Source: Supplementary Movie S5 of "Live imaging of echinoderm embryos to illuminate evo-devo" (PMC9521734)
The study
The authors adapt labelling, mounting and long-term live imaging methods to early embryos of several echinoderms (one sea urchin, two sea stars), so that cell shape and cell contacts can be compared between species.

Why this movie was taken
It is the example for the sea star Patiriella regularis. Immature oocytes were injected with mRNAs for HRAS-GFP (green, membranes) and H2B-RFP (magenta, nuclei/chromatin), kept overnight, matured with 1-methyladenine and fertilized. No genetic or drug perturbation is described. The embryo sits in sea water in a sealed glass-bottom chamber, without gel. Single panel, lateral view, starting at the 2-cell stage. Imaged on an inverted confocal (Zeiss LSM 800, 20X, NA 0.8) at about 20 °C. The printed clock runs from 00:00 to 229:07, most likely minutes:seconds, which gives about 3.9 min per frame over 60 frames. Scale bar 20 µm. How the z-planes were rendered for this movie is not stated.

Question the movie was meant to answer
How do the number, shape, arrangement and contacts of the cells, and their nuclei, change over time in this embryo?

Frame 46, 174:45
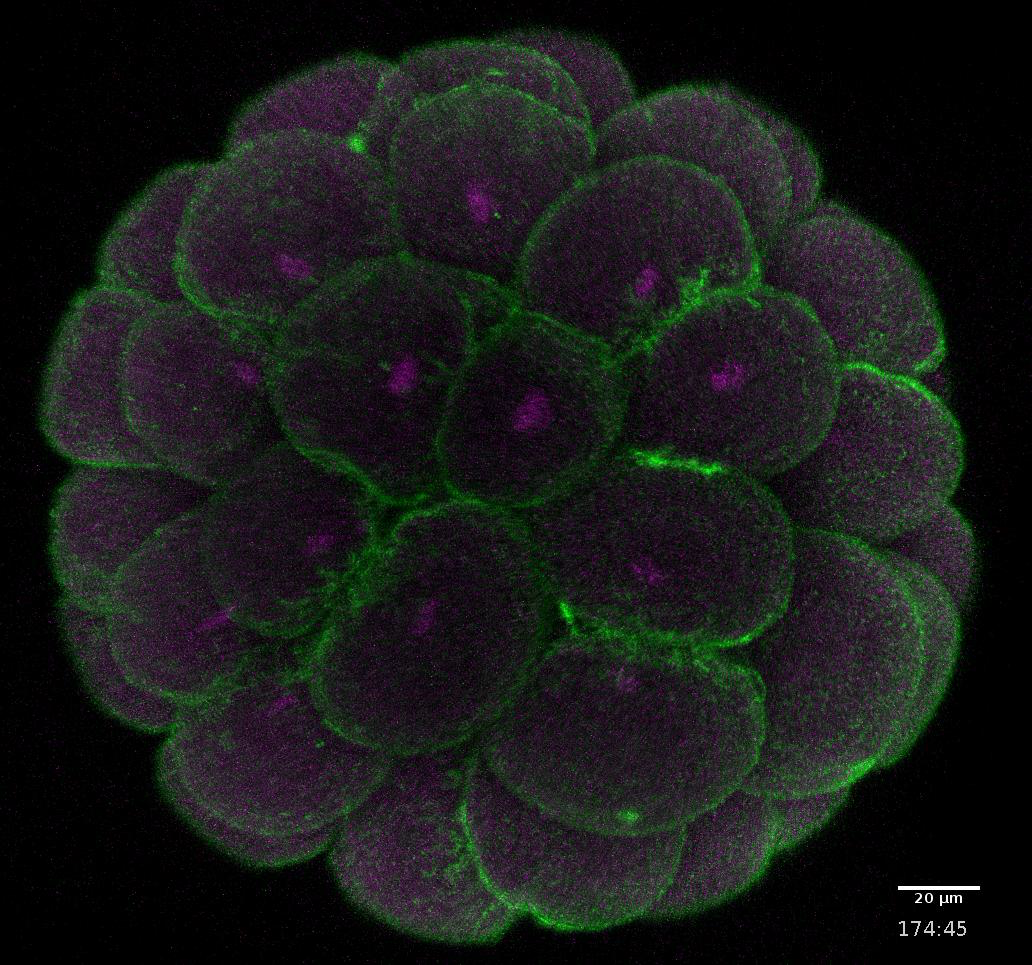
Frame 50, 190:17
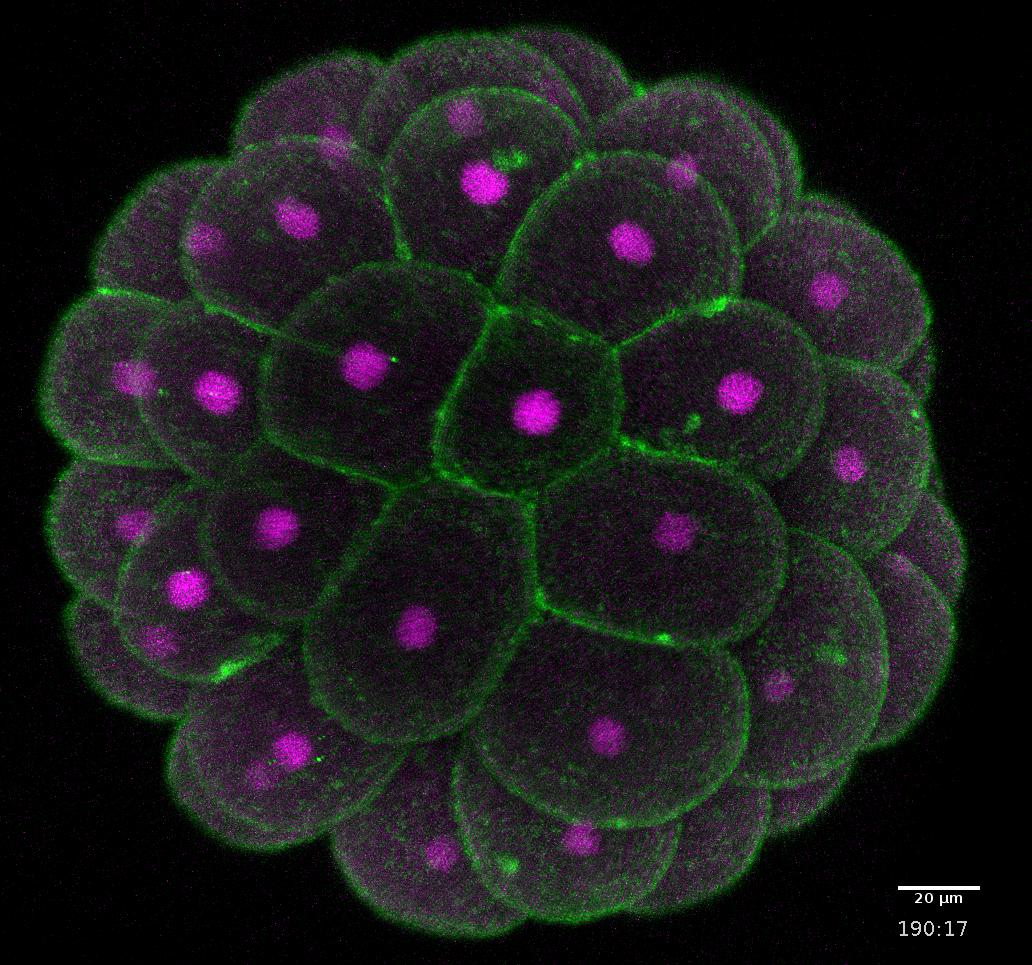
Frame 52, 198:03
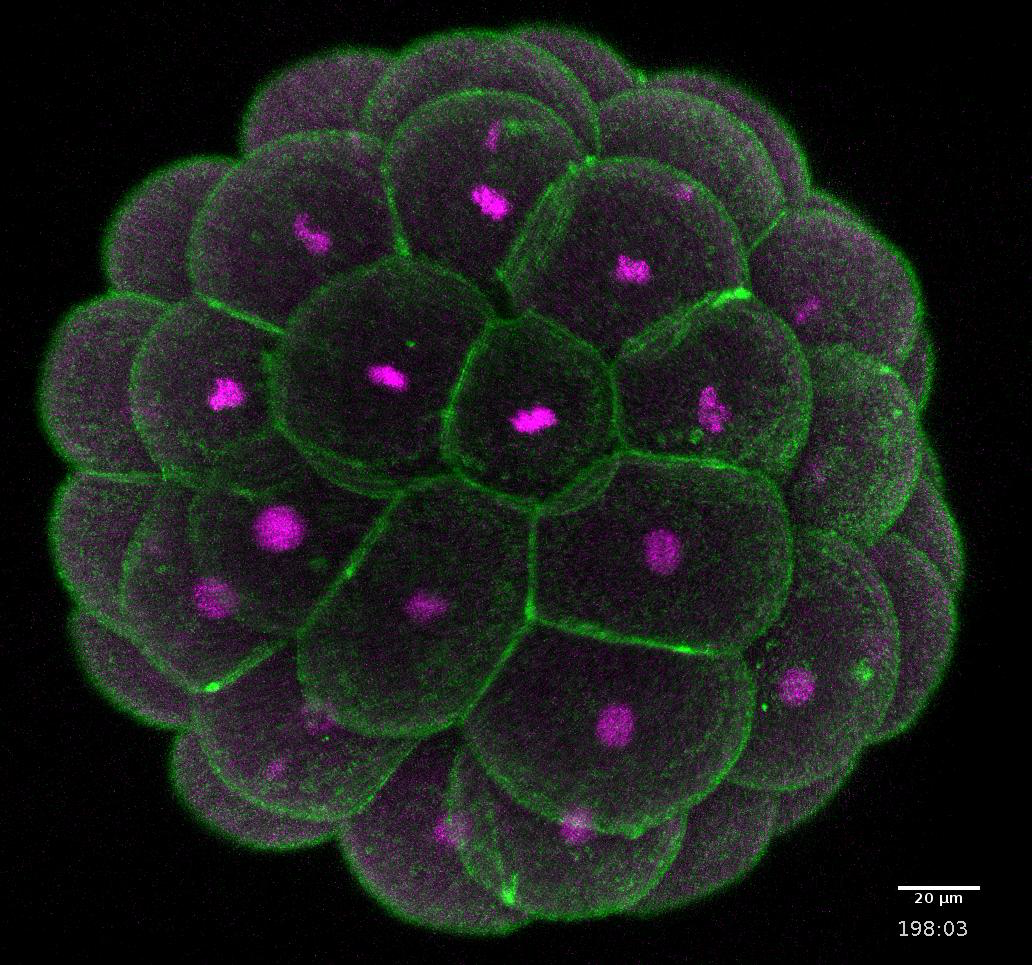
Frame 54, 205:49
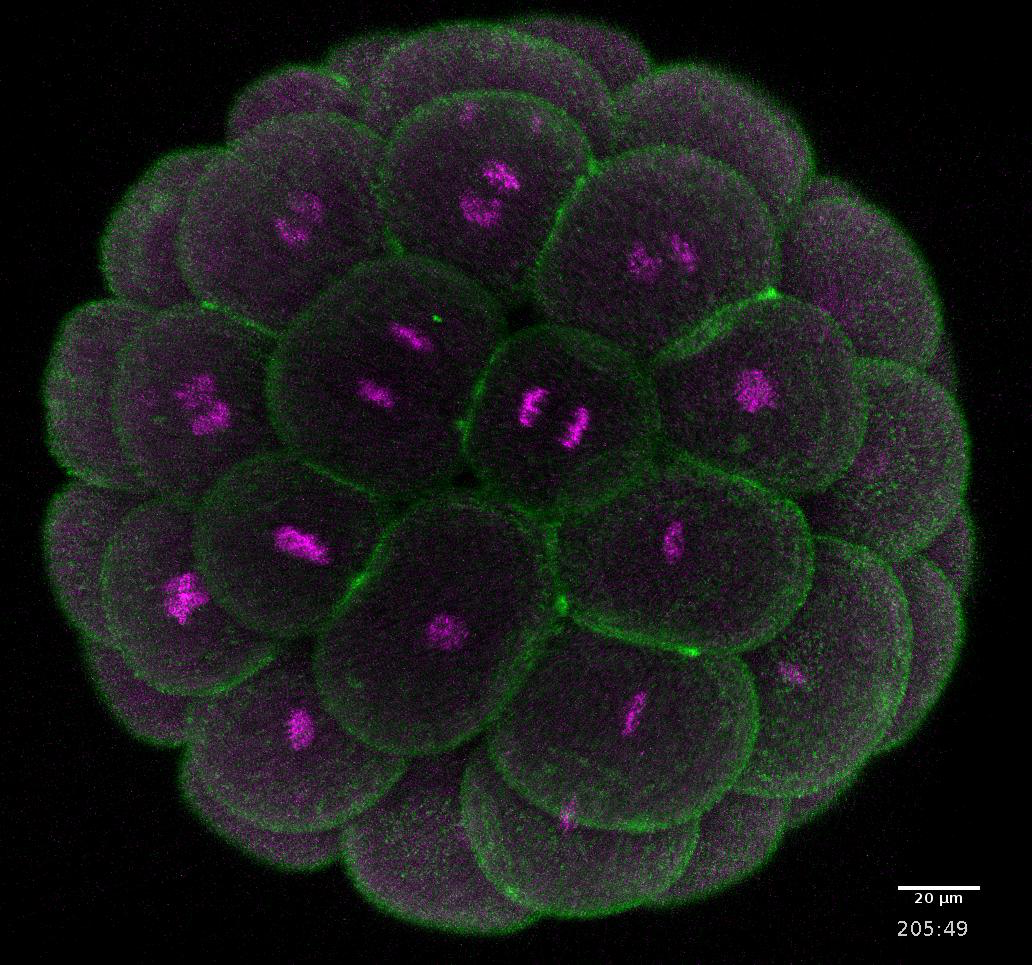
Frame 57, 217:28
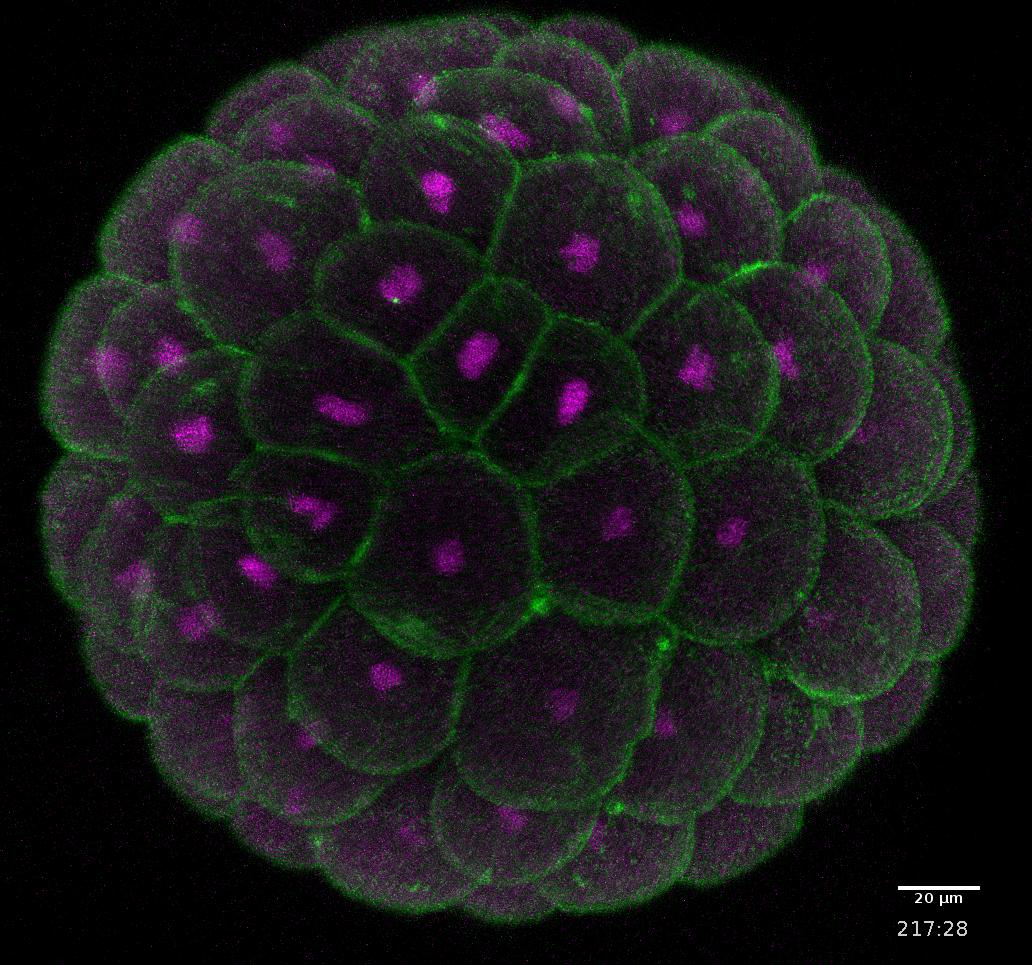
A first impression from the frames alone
Two sisters choose roughly perpendicular spindle axes, and the central cell's spindle turns back toward its mother's axis. Seen: at 166:59 the mother's chromatin parts along a mostly left-right axis. At 198:03 the central daughter's bar lies nearly parallel to that axis, so its spindle starts roughly perpendicular to the last division, as alternating cleavage would predict. The plate then turns about 50 degrees, and by 205:49 its masses part along almost the same left-right axis as the mother's. Its left sister turns little and parts nearly at right angles to the mother's axis. Inference: the rotation appears to override default alternation in one sister only. Possible causes are contact geometry where this cell filled the former gap, its own shape, or off-centre cortical pulling. The earlier notes report the rotation but not that it reverses the expected alternation.

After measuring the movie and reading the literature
One sister cell repeats its mother's division direction
In one normal sea star embryo, one cell's chromosome plate turns shortly before division so that the cell divides in the same direction as its mother, while its sister divides across that direction; the cause is untested.

What cannot be tested comes first: the movie shows chromatin and outlines in projection, without a spindle label, 3D data or perturbation, so no cause can be established.

The end result is real, in one cell. The mother's chromatin parts along 154-162 degrees. The central daughter's parts along 153-155 degrees and the left sister's along 60 degrees; on an approximate sphere they are 3-4 and 87 degrees from the mother's axis. The central bar goes from 14 to 33 to 66 degrees while the sister's plate moves about 9 degrees. It stays edge-on, which argues against simple tilt.

The start is overstated. The first bar implies a spindle 50-58 degrees from the mother's axis, oblique rather than perpendicular, and it is a clump one frame after a round nucleus. Only the later 33-degree turn begins from a clean plate. Two other cells shift by about 40-50 degrees, so a large turn is not unique.

'Default alternation overridden in one sister only' fails as a general statement. Among eight daughters of the four clearest front mothers, seven divide 60-90 degrees from the mother and only this one is near parallel. But of all 14 readable daughters, six are below 60 degrees, including a second near-parallel one at the foreshortened edge. In Patiria miniata, 5 of 10 are 17-34 degrees from the mother's axis, and two of five pairs combine a 29-34-degree sister with a near-perpendicular one.

Shape gives a partial account. The other seven segmented P. regularis cells divide within 13 degrees of their interphase long axis. The central cell is nearly round in mitosis (aspect ratio 1.04-1.09) and divides 72-78 degrees off its weak long axis. A weak shape cue could free the spindle, but does not predict a division nearly across that axis. The same test in P. miniata is not clean: three of ten cells are 49-67 degrees off their interphase axis, two of them elongated. I therefore lowered this explanation to 0.35. The final plates are parallel to the sister interface within about 8 degrees, but that interface was formed across the mother's axis, so this is not independent evidence for a contact cue.

No opened figure or supplement of the source paper shows this experiment or division axes. The nearest paper opened describes T-shaped sister pairs and live spindle rotation in ascidians, tied to apical shape. What is left is a sea star example of a known kind, with one division nearly across a weak outline axis.

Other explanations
1. Uncongressed chromatin. For: round nucleus one frame earlier, clumpy bar, other first bars also miss the final axis by up to 40-50 deg. Against: the frame-53 plate is clean and still turns 33 deg. Likely for the first 19 deg (0.5); for the whole turn 0.1.
2. Tilt in projection or embryo motion. For: z-rendering is unstated. Against: the bar stays edge-on, the cell is near the centre, the left sister turns about 9 deg the other way, and sphere correction changes little. Only raw stacks settle it. 0.1.
3. Both sisters follow their own long axes. Left sister fits (8-9 deg); central sister does not in projection (72-78 deg). A 3D long axis cannot be measured from this movie. 0.25.
4. Contact or cortical pulling, including the sister interface. For: final plate parallel to the interface within 8 deg. Against: that interface was itself made across the mother's axis, so this is nearly the same fact as repeating the mother's axis, not separate evidence. No microtubule, dynein, NuMA or cadherin label. 0.2.
5. A default alternation overridden in one sister only (the reader's inference). Against: 6 of 14 main-movie daughters are below 60 deg and 5 of 10 in P. miniata are at 17-34 deg. Supported only among the 8 front daughters (7 of 8 at 60-90 deg). 0.15.

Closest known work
PMC5319837 (opened, passages read): ascidian embryos. Says early daughters usually divide orthogonally to the mother; describes T patterns where one of two sisters repeats the mother's axis, spindle rotation live in several such cells, and alignment with the apical long length. SAME: T arrangement and rotation in the sister that repeats the mother's axis. DIFFERENT: invariant lineages following shape; here one sea star cell, dividing nearly across a weak visible long axis.
PMC9380389 (opened, passages read): live imaging of P. regularis and P. miniata, cell-size asymmetry to the 16-cell stage; the passages read give no mother-daughter division axes.
Abstracts only: PMC12193269 (prometaphase axis predicts orientation) and PMC11165716 (stress reorients division in metaphase); PMC2781390 (no predetermined pattern in mouse 8-16 cells); PMC5216124 (E-cadherin/LGN couples orientation to adhesion), a check.
LEFT AS NEW: the example in a sea star, and one division nearly across a weak outline axis.

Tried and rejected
The claim needs 3D spindle axes, 3D cell shape and a perturbation; none can be run on this rendered movie. Automatic linking in P. miniata gave one full lineage and was discarded; pairs were read by hand, and the lower cells were not scored. The shape test was then run in P. miniata and did not give a clean long-axis rule; some outlines there are unreliable (D2 in frame 44 cuts the cell, and its axis jumps from 157 to 48 deg). One main-movie outline leaked (LLa, frame 52) and was excluded. Division axes and mass positions in checks were entered by hand. Sphere correction shifts some edge cells by up to about 26 deg, so they carry little weight. Searches found no sea star study of division axes. My first submission gave 4 of 10 for P. miniata; the sphere count is 5 of 10. It also named a paper id no tool had returned; that is removed.

